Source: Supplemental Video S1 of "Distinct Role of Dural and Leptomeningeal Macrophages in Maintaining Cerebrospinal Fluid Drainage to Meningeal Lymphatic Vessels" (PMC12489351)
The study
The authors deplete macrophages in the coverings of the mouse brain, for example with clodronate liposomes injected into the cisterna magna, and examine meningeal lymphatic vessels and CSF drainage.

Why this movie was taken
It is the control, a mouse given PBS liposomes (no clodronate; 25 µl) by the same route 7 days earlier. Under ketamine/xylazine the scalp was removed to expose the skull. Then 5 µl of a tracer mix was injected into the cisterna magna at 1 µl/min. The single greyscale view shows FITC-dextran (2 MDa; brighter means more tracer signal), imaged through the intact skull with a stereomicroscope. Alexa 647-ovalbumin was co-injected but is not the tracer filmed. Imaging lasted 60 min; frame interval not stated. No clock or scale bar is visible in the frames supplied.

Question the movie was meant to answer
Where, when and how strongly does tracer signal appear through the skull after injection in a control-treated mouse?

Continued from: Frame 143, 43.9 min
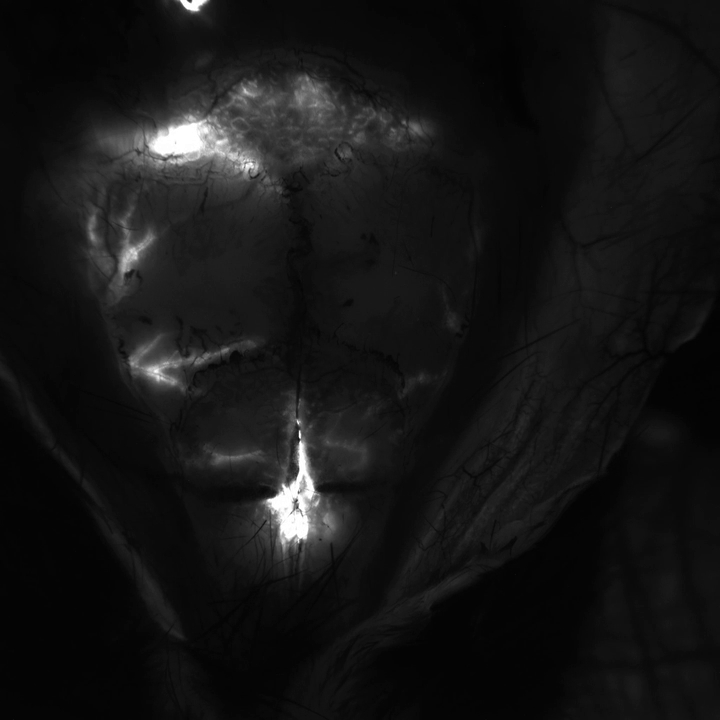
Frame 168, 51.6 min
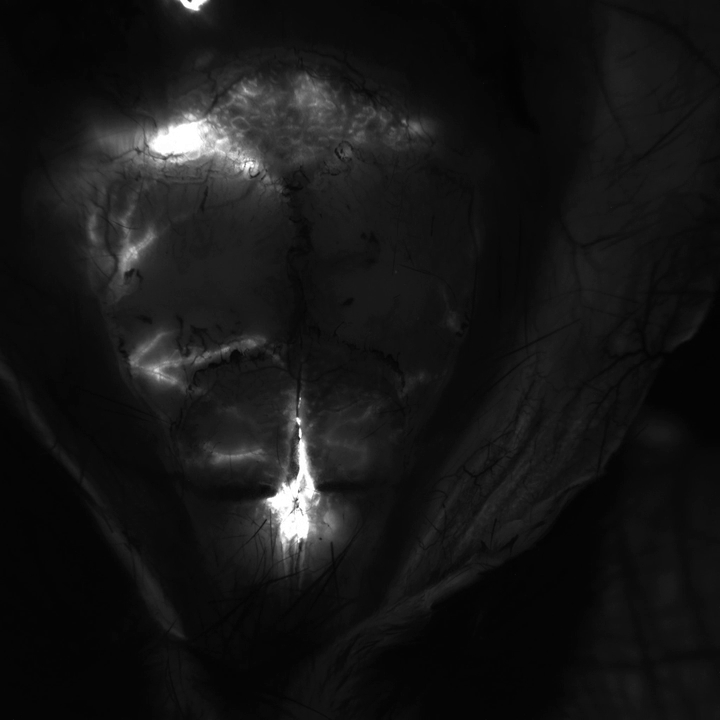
CSF continues to shift dextran from proximal to distal paths over the forebrain, slowly and without any sudden step. Around the presumed middle cerebral branch, the trunk and lower prong near the lateral edge dim gradually, while the far part of the upper fork brightens and a faint tip nears the midline along the coronal suture. The parietal limbs and the weaker opposite branches also fade. This supports declining supply from the base with onward perivascular transport, although dilution or movement deeper could also dim the trunk.

Tracer also reaches new frontal paths: a faint oblique line appears over each frontal lobe, behind the earlier transverse and hooked lines, and both strengthen. They probably follow further anterior cerebral branches or cortical veins, and they fill as the hooked line fades.

The midline bead behind the frontal focus keeps brightening, and a faint trace extends back from it toward the coronal suture, between the hemispheres or beside the superior sagittal sinus. Dural lymphatics run there, but signal continuous with the bright focus does not show uptake. Faint streaks ahead of the focus, between the presumed olfactory bulbs, become slightly clearer, perhaps tracer nearing the olfactory exit. The rear lateral focus stays saturated and the rear midline focus fades only slowly now, so clearance at the back remains unresolved.

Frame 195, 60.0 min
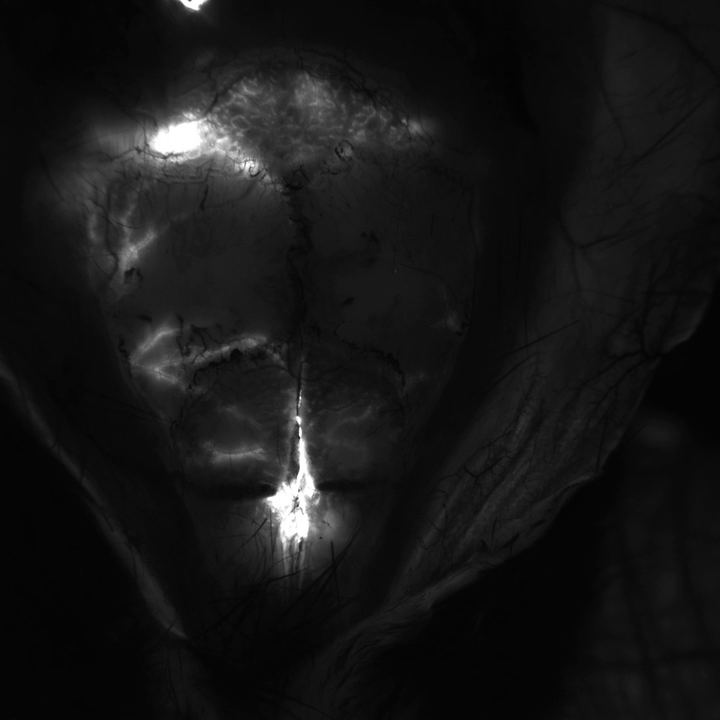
CSF is now emptying the proximal forebrain paths while the farthest ones still gain or hold tracer. Over these 8 minutes, the trunk of the presumed middle cerebral branch dims by more than a quarter, and the parietal limbs and weaker opposite-side branches fade gradually. In contrast, the short prong pointing rearward from that trunk brightens, the end of the coronal-suture path brightens and nears the midline, and the oblique frontal lines strengthen. The skin flap is steady, and general bleaching would not spare the gaining paths. This supports falling supply from the base with onward flow; dilution or movement deeper could add to the loss.

The rear lateral focus beside the presumed transverse sinus shrinks by only a few per cent at its edges, and its saturated core hides the rest. The rear midline focus is the clear case of loss: it now holds about a quarter of its peak signal at 8–10 min, although dispersal and drainage cannot be told apart. The bead persists, and a thin line reaches farther back between the hemispheres, probably tracer in the interhemispheric space or beside the sagittal sinus.

In this control mouse, therefore, tracer filled the back first, the olfactory approach next and surface vessels last, unevenly between sides. Neither lymphatic uptake nor olfactory outflow was directly shown.

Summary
CSF carries 2 MDa dextran by bulk flow through the subarachnoid space and, probably, along surface vessels. By 0.6 min, tracer had reached the space over the back of the brain, probably above the cerebellum. It built up there steadily, levelled off by about 4.3 min and formed foci on both sides by 5.3 min. It then surfaced at the frontal midline before the presumed olfactory bulbs, probably in the olfactofrontal cistern, faintly at 6.5 min and intensely by 9.3 min. No front crossed the parietal bones, so it probably travelled along the brain's underside.

From 10–12 min, tracer emerged laterally along presumed middle cerebral branches on both sides, and from about 16.5 min over the frontal lobes. The rear midline focus began fading after about 10 min and kept only about a quarter of its peak by 60 min. The lateral trunk peaked near 32 min and then dimmed, while distal branches, new frontal lines and a midline path kept brightening or lengthening, suggesting falling supply and onward redistribution. Most dorsal cortex stayed near background. Border macrophages were not imaged, so the movie cannot show what they contributed.

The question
The movie answers where and when clearly for this animal, to within its roughly 0.9 min between distinct pictures, and how strongly only partly. Tracer appears at the back first (0.6–5.3 min), the frontal midline next (6.5–9.3 min; established at 13.0 min), and lateral and frontal vessel-like paths last (from 10–12 min; extensive at 31.2 and 35.6 min). The rear lateral and frontal midline foci become the strongest and stay saturated, surface paths are intermediate, and dorsal cortex is near background. By 60.0 min, the rear midline focus and many proximal lateral paths have dimmed, while frontal midline signal persists.

Saturation, bone, unknown depth and brief lighting dips at about 30 and 33–36 min prevent true quantification. In the movie labelled as clodronate-treated, tracer appears later throughout (back from about 13 min, lateral branches about 21 min, frontal midline about 45 min). One animal per group, with possible file swapping, cannot show what macrophage depletion changes. Lymphatic uptake and olfactory outflow are not directly shown.

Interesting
1. Tracer reaches the frontal midline before the lateral cortex. This could mean that a basal route along anterior cerebral arteries fills the olfactory approach early. The sequence is certain in this mouse but reversed in the companion movie, so it may vary between animals; the route is moderately likely. Dynamic contrast MRI, or light-sheet imaging of heads fixed at 5, 10 and 15 min, could test it.

2. The two sides are reached at similar times but fill unequally, and the frontal paths diverge late: the hooked branch fades while the opposite line brightens. Off-centre injection, differing arterial pulsation or different arachnoid connections could explain this. The asymmetry is clear; its cause is unknown. Repeat injections with varied needle position, plus two-photon imaging with artery labelling, could separate these.

3. Two rear pools behave differently, and tracer extends back along the midline as a bead (distinct by about 40 min) and thin line. The rear midline pool empties early while the lateral pool beside the transverse sinus stays saturated; dispersal, drainage or trapping could explain this. The midline signal could fill the interhemispheric space, or enter dura beside the sagittal sinus; transcranial views cannot separate these (PMC7706057). Confidence in location is low. Prox1 or LYVE1 labelling with tracer in dural whole mounts and decalcified skull sections could distinguish them.

